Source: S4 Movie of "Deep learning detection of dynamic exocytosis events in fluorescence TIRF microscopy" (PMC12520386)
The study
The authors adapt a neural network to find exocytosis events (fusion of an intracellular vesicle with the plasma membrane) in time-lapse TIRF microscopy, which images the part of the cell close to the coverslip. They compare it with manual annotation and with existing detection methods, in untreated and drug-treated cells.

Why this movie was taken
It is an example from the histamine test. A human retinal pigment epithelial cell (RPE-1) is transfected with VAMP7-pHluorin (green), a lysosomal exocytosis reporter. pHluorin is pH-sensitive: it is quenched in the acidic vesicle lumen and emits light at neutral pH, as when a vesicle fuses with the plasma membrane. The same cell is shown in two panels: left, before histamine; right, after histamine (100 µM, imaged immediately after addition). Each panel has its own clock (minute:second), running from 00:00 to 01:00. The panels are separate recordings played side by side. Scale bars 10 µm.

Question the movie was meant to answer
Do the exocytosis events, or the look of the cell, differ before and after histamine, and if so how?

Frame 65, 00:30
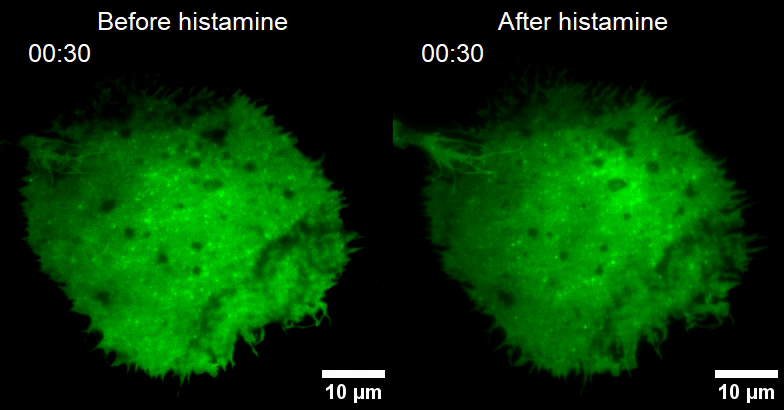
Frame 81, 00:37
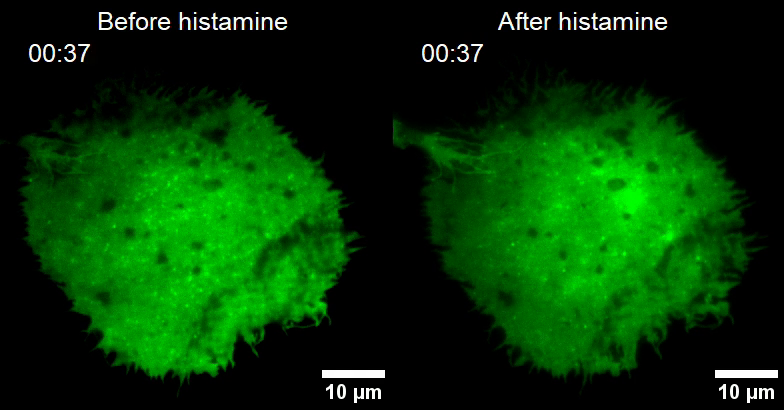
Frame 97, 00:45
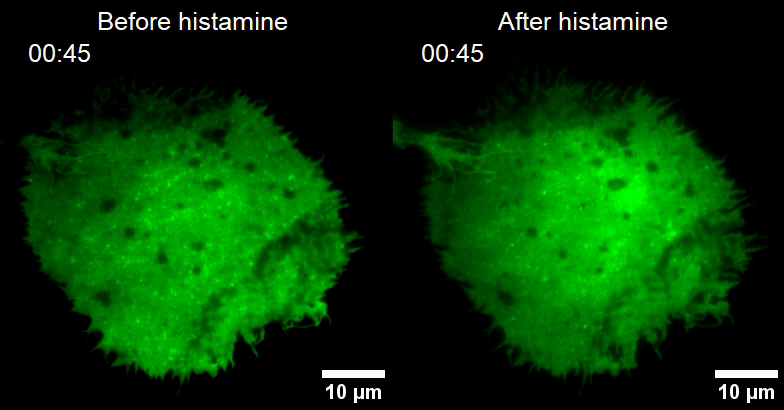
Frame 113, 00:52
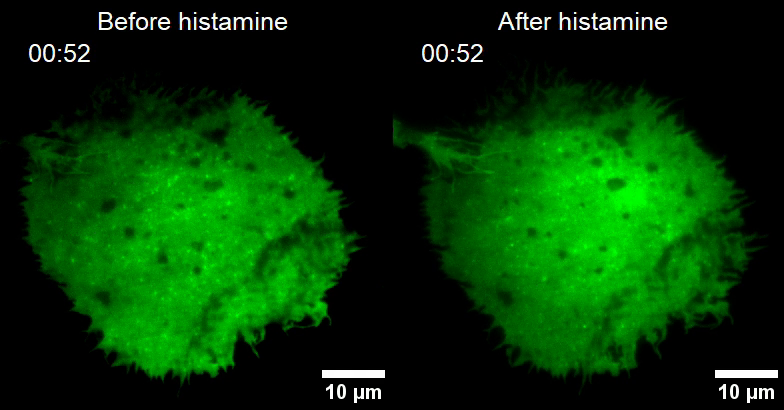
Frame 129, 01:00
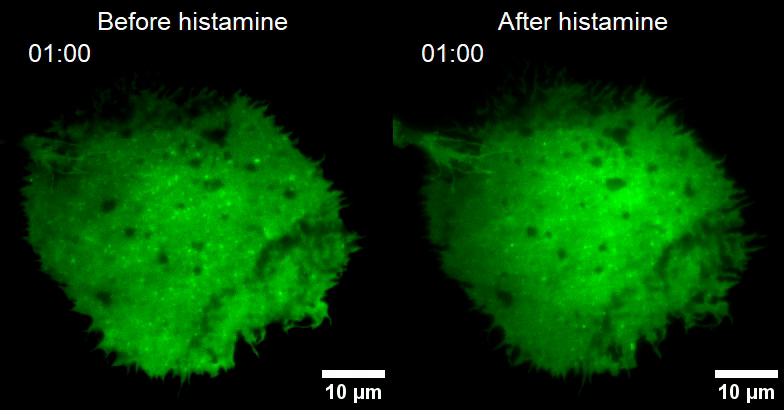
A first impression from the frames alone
Bright zone holds its place for about 25 s instead of dispersing. The early large event spreads and loses most of its brightness within about 5 s, so VAMP7 seems free to diffuse in this membrane. This later zone stays intense and in place from about 34 s until it begins to ease near the end, with few resolved flashes inside it. It therefore needs continued hidden delivery, a domain that traps VAMP7, or locally closer membrane contact. A fusion hotspot turning into a VAMP7-retaining plasma-membrane domain would be unexpected. Display saturation hides its true time course.

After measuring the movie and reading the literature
Clipped display makes a fading zone look steady
In the one cell filmed, a patch of membrane seems to hold its brightness for about 25 seconds after histamine, but many of its pixels are at the display maximum; after an estimated correction, its brightness relative to the nearby membrane rises twice and falls back close to where it began, so lasting trapping of the protein is not shown.

This is one zone in one cell, and the decisive test, the unclipped raw recording, could not be run. Neither a membrane dye nor bleaching recovery exists, so mechanism is inferred.

After histamine the underside of the cell brightens as vesicles fuse and leave VAMP7-pHluorin in the membrane: the mean rises from 87 to 127 and my detector finds 609 flashes against 167 before histamine (automatic, not hand-checked). A neighbouring cell's process stays at 83-88, so the illumination and display gain did not change.

The zone exists and stays in place, but its steady intensity is a display limit: about 38-75% of core pixels are at the top of the scale for most of 35-58 s. The same place was already 1.14-1.21 times brighter than its surroundings before histamine. Lasting bright areas are also common in the paper's other movies without histamine, for example 29 of 29 sampled sites in S2 and 55 of 57 in S5.

Estimating the hidden mean and dividing by the surrounding annulus gives, relative to the start, 1.17 at 19-22 s, 1.08 at 28-32 s, 1.17 at 35-38 s, 1.09 at 42-53 s and 1.03 at 57-60 s. A synthetic zone that truly kept its contrast was recovered as such. In the same cell, 37 of 147 overlapping sites had a comparable peak and kept a median 34% of the excess; this zone kept 15%. It is not unusually persistent.

Several measurements go against a simple story of dispersal. The fall at 20-30 s comes from the surroundings rising, not the core dropping. As a plain difference rather than a ratio, core minus annulus ends at 45 against 22 at the start; the ratio is preferred because before histamine, at similar brightness, the difference was already 36. The end ratio is 0.98 to 1.07 depending on the annulus. There is a flat shelf at 42-53 s. Free diffusion at the 0.3 µm²/s of one early event predicts 1.08 at the end against 1.02 seen, but cannot produce the final drop at any value tried. So I claim no excess persistence, not a diffusion mechanism.

The scarcity of late flashes inside is not evidence: added flashes are found in 35-45% of trials in the clipped core and 100% in a nearby ring. Continued delivery is therefore possible and would need little.

The source paper reports 2D diffusion of VAMP7 and a transient histamine effect; its Fig 3E shows no clipped zone. Cargo retention is known for CD63, and hotspots whose membrane cargo shows no enrichment unless captured are known for RAB6 carriers. Nothing new is left.

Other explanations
1. Plasma-membrane domain that retains VAMP7 (about 5%). For: the zone stays put; the core does not fall at 20-30 s; flat shelf at 42-53 s; core-minus-annulus ends at 45 against 22 at the start. Against: the ratio returns to 1.03 (0.98-1.07 by annulus); the pre-histamine offset at similar brightness was 36; the zone keeps less excess than the median site (15% against 34%); a retained synthetic zone would have been detected and would have been 62-100% clipped, against 38-74% seen.
2. Hidden continued delivery (about 60% as a contributor to the 42-53 s shelf; compatible with the main explanation). For: flashes continue elsewhere; detection in the core is lost; the gradient needs about 54-60 units/s against about 850 for the large event (assuming D 0.3). Against: it cannot be counted under clipping.
3. Local closer contact or uneven illumination (about 60% for the fixed 1.2x offset, not separated from steady VAMP7 enrichment; about 8% for the change after histamine). For: offset present before histamine. Against for the change: rises are step-like; dark-oval/ring ratio stays 0.58-0.64. A local contact change is not excluded without a membrane dye.
4. Drift, focus or display rescaling (under 2%). Drift at most 1 px; the neighbouring process stays at 83-88.

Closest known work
Nearest: source paper PMC12520386 (passages and figures opened): VAMP7-pHluorin diffuses in 2D after fusion and histamine transiently raises exocytosis. Same process; this zone is not described.
PMC439782 (passages opened): after lysosome fusion in mouse fibroblasts CD63-GFP was retained in puncta, depending on synaptotagmin VII. Genuine retention of another cargo at punctum scale; not shown here for VAMP7.
PMC6605799 (passages opened): secretion hotspots near focal adhesions for RAB6 cargo; membrane cargos showed no enrichment unless immobilised, which the authors attribute to rapid diffusion. Same idea of local delivery without retention; different pathway and cells.
PMC6533288 (passages opened): limited diffusion of synaptic pHluorin cargo; different cells and scale.
PMC5525284 (passages opened): sustained release plus lateral diffusion model; different cargo.
The authors' earlier dataset paper (ref 34) was not returned by search and was not read. Nothing is left as new.

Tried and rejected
Rescaling, drift or focus: rejected by a constant neighbouring process and at most 1 px drift. Counting late flashes in the zone: uninformative, since injected flashes are missed. Retained-domain test: positive control worked. Pure diffusion as a full account: rejected for the last 7 s, where D from 0.05 to 1.0 predicts 1.055-1.084 and 1.016 is seen; for 21-28 s only D of 1.0 matches, three times the measured value. My first reading that the 20-30 s fall showed dispersal of the core: withdrawn, the core stayed at 214-220 while the annulus rose. Zone as a uniquely persistent site: rejected, 15% of excess left against a median 34% over 37 sites; 4 of 37 kept 75% or more. Gaussian fits after about 7 s fail because new events arrive.

